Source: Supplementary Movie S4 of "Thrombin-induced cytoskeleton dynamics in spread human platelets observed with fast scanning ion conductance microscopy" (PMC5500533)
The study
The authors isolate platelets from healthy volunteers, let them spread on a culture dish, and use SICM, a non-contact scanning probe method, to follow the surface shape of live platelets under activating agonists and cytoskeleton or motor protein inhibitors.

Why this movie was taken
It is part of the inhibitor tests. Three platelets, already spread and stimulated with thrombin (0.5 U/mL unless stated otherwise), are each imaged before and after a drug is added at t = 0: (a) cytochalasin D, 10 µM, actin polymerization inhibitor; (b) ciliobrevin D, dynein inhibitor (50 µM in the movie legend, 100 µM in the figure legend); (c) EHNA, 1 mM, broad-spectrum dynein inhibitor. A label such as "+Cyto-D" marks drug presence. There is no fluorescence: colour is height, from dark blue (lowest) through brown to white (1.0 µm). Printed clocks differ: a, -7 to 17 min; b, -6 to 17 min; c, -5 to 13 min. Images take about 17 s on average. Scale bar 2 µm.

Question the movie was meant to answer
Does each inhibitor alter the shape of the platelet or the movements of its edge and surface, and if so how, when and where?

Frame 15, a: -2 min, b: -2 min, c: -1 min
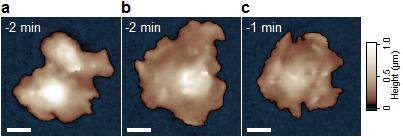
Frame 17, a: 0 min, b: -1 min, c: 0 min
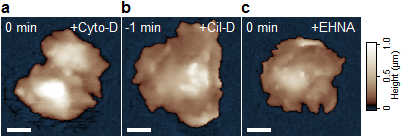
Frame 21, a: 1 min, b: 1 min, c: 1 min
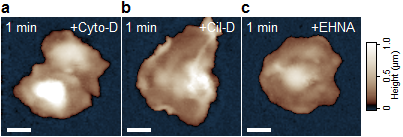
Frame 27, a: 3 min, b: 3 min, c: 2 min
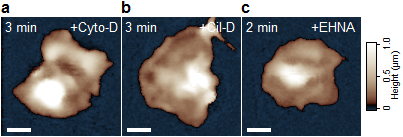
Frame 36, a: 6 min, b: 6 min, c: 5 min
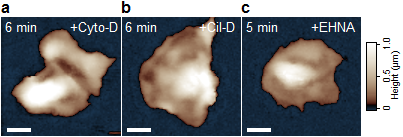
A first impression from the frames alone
Two dynein inhibitors reproduce the early edge arrest of an actin poison. Seen: all three edges ruffle until drug arrival and become nearly still within about 1-3 min, whether the drug is cytochalasin D, ciliobrevin D or EHNA. The earlier notes measured exchange near 1 µm² per scan or less in each. Established: actin assembly drives lamellipodia, whereas dynein acts on microtubules. Inference: either dynein supports edge renewal on a minute scale, for example by microtubule sliding or delivery, or both compounds reach actin or thrombin signalling off target. Notes report that nocodazole-treated companion platelets keep moving, so a role needing intact microtubules is hard to reconcile unless stable coil microtubules survived.

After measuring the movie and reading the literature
Dynein drugs still platelet edges like actin poison
In one thrombin-stimulated platelet per drug, two drugs used to block the motor protein dynein stop the rippling cell edge within about three minutes, as an actin poison does; the source paper already reports and plots this, and whether dynein is the cause is untested.

What is not known comes first: nobody measured dynein, actin assembly or surviving microtubules after these drugs, and height movies cannot supply that. The arrest is seen; its cause is inferred.

Platelets stimulated with thrombin keep rebuilding their margin. Before drug, the three platelets here exchange about 3-5 µm² of edge area per scan. After cytochalasin D, ciliobrevin D or EHNA, 3 of 3 fall to about 1 µm² or less, and in each all 45 later scans lie below that platelet's own pre-drug minimum. Relative to perimeter this equals a formaldehyde-fixed platelet and a not yet active one. The measure is not failing: nocodazole, Y-27632 and the kinesin inhibitor give 0 of 47 comparably still scans each. Blebbistatin does slow the edge by about a third, without stopping it. The first reader's observation is confirmed.

'Reproduce' needs limits. Half-fall takes about 1.4-1.5 min with the dynein drugs against 0.3 min with cytochalasin D, but that clock skips two minutes at addition and each drug has one platelet here. The ciliobrevin platelet also retracts, domes, and creeps slightly faster late on. Net retraction under EHNA is no clearer than before the drug, so I drop it as a shared feature.

The paper reads the arrest as a dynein role. For that: two unlike inhibitors, a dose curve, solvent controls and seven platelets per drug. Its images also show filamentous tubulin in active platelets, and I saw no image of tubulin under nocodazole, so some microtubules may survive that drug. Against: EHNA works at 1 mM and not at 10 µM. This argues against phosphodiesterase-2 or adenosine deaminase but leaves every target hit only at high dose. Ciliobrevin needs about 50 µM, where chemists call selectivity difficult and a review calls its specificity unresolved. The bright dynein spots lie at the cell centre, away from the moving rim. Filopodia, which the authors link to possible apoptosis, and doming suggest injury. I lean towards a mainly off-target arrest (about 55%) over a true dynein requirement (about 40%). A report that EHNA blocks actin assembly is known to me only from memory and could not be retrieved.

Deciding tests are a genetic or unrelated dynein block, tubulin staining under nocodazole, washout, and actin and calcium readouts at these doses.

The source paper states the similar decrease, plots it in Fig. 4 with solvent controls and the nocodazole contrast, and says the mechanism remains unclear. The finding is real but already published. This check adds only the scan counts, the fixation floor and the caution about dose.

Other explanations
1) Dynein truly supports edge renewal (about 40%). For: two drugs, dose response, n = 7, kinesin inhibitor inactive; ciliobrevin D rapidly and reversibly halts axon extension; filamentous tubulin survives in active platelets (Fig. 5c). Against: doses, central dynein, nocodazole platelet keeps moving. 2) EHNA acting on PDE2 or adenosine deaminase (a few percent, counted within off-target): 10 µM EHNA inactive in the one platelet shown. 3) Vehicle or perfusion (under 3%): Fig. 4 solvent traces active; the DMSO-dissolved Y-27632 platelet has 0/47 arrested scans; blebbistatin in DMSO does slow (median 2.89 to 1.89 µm²/scan, 39/47 below its pre-drug minimum), which counts mildly for a vehicle, drug or ageing drift but is not an arrest. 4) Segmentation or scan artefact (under 2%): the same measure separates live from fixed, and surface height activity falls too.

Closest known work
PMC5500533 (source, opened): same result in the same platelets, same nocodazole contrast; favours a dynein role. Nothing biological is left as new; only the per-scan count and fixation-floor comparison are added. PMC4491617 (opened): ciliobrevin D rapidly and reversibly stops axon extension, specificity unresolved; neurons, not platelets. PMC5478271 (opened): full inhibition can need 50-100 µM ciliobrevin, where selectivity is hard to achieve; no platelets. PMC11285727 (opened): dynein slides microtubules in proplatelet growth; not spread platelets. From memory only, not retrieved: a 1984 PNAS report that EHNA inhibits motility and actin assembly; a lead, not evidence.

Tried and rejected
Retraction bias as a shared feature of both dynein drugs: rejected on counts, since EHNA's 7/10 is little different from its pre-drug 8/15; it holds only for the one CilD platelet. Kinetic lag as a new finding: held back (clock gap, unknown mixing, n = 1 each). Duplicated frames: none in S4; S5 blebbistatin frames 74-75 repeat. First nocodazole exchange value is a likely segmentation outlier. Vehicle and PDE2 routes: see rivals. Searches for an open EHNA-actin paper and for later dynein-drug tests in platelets found none.

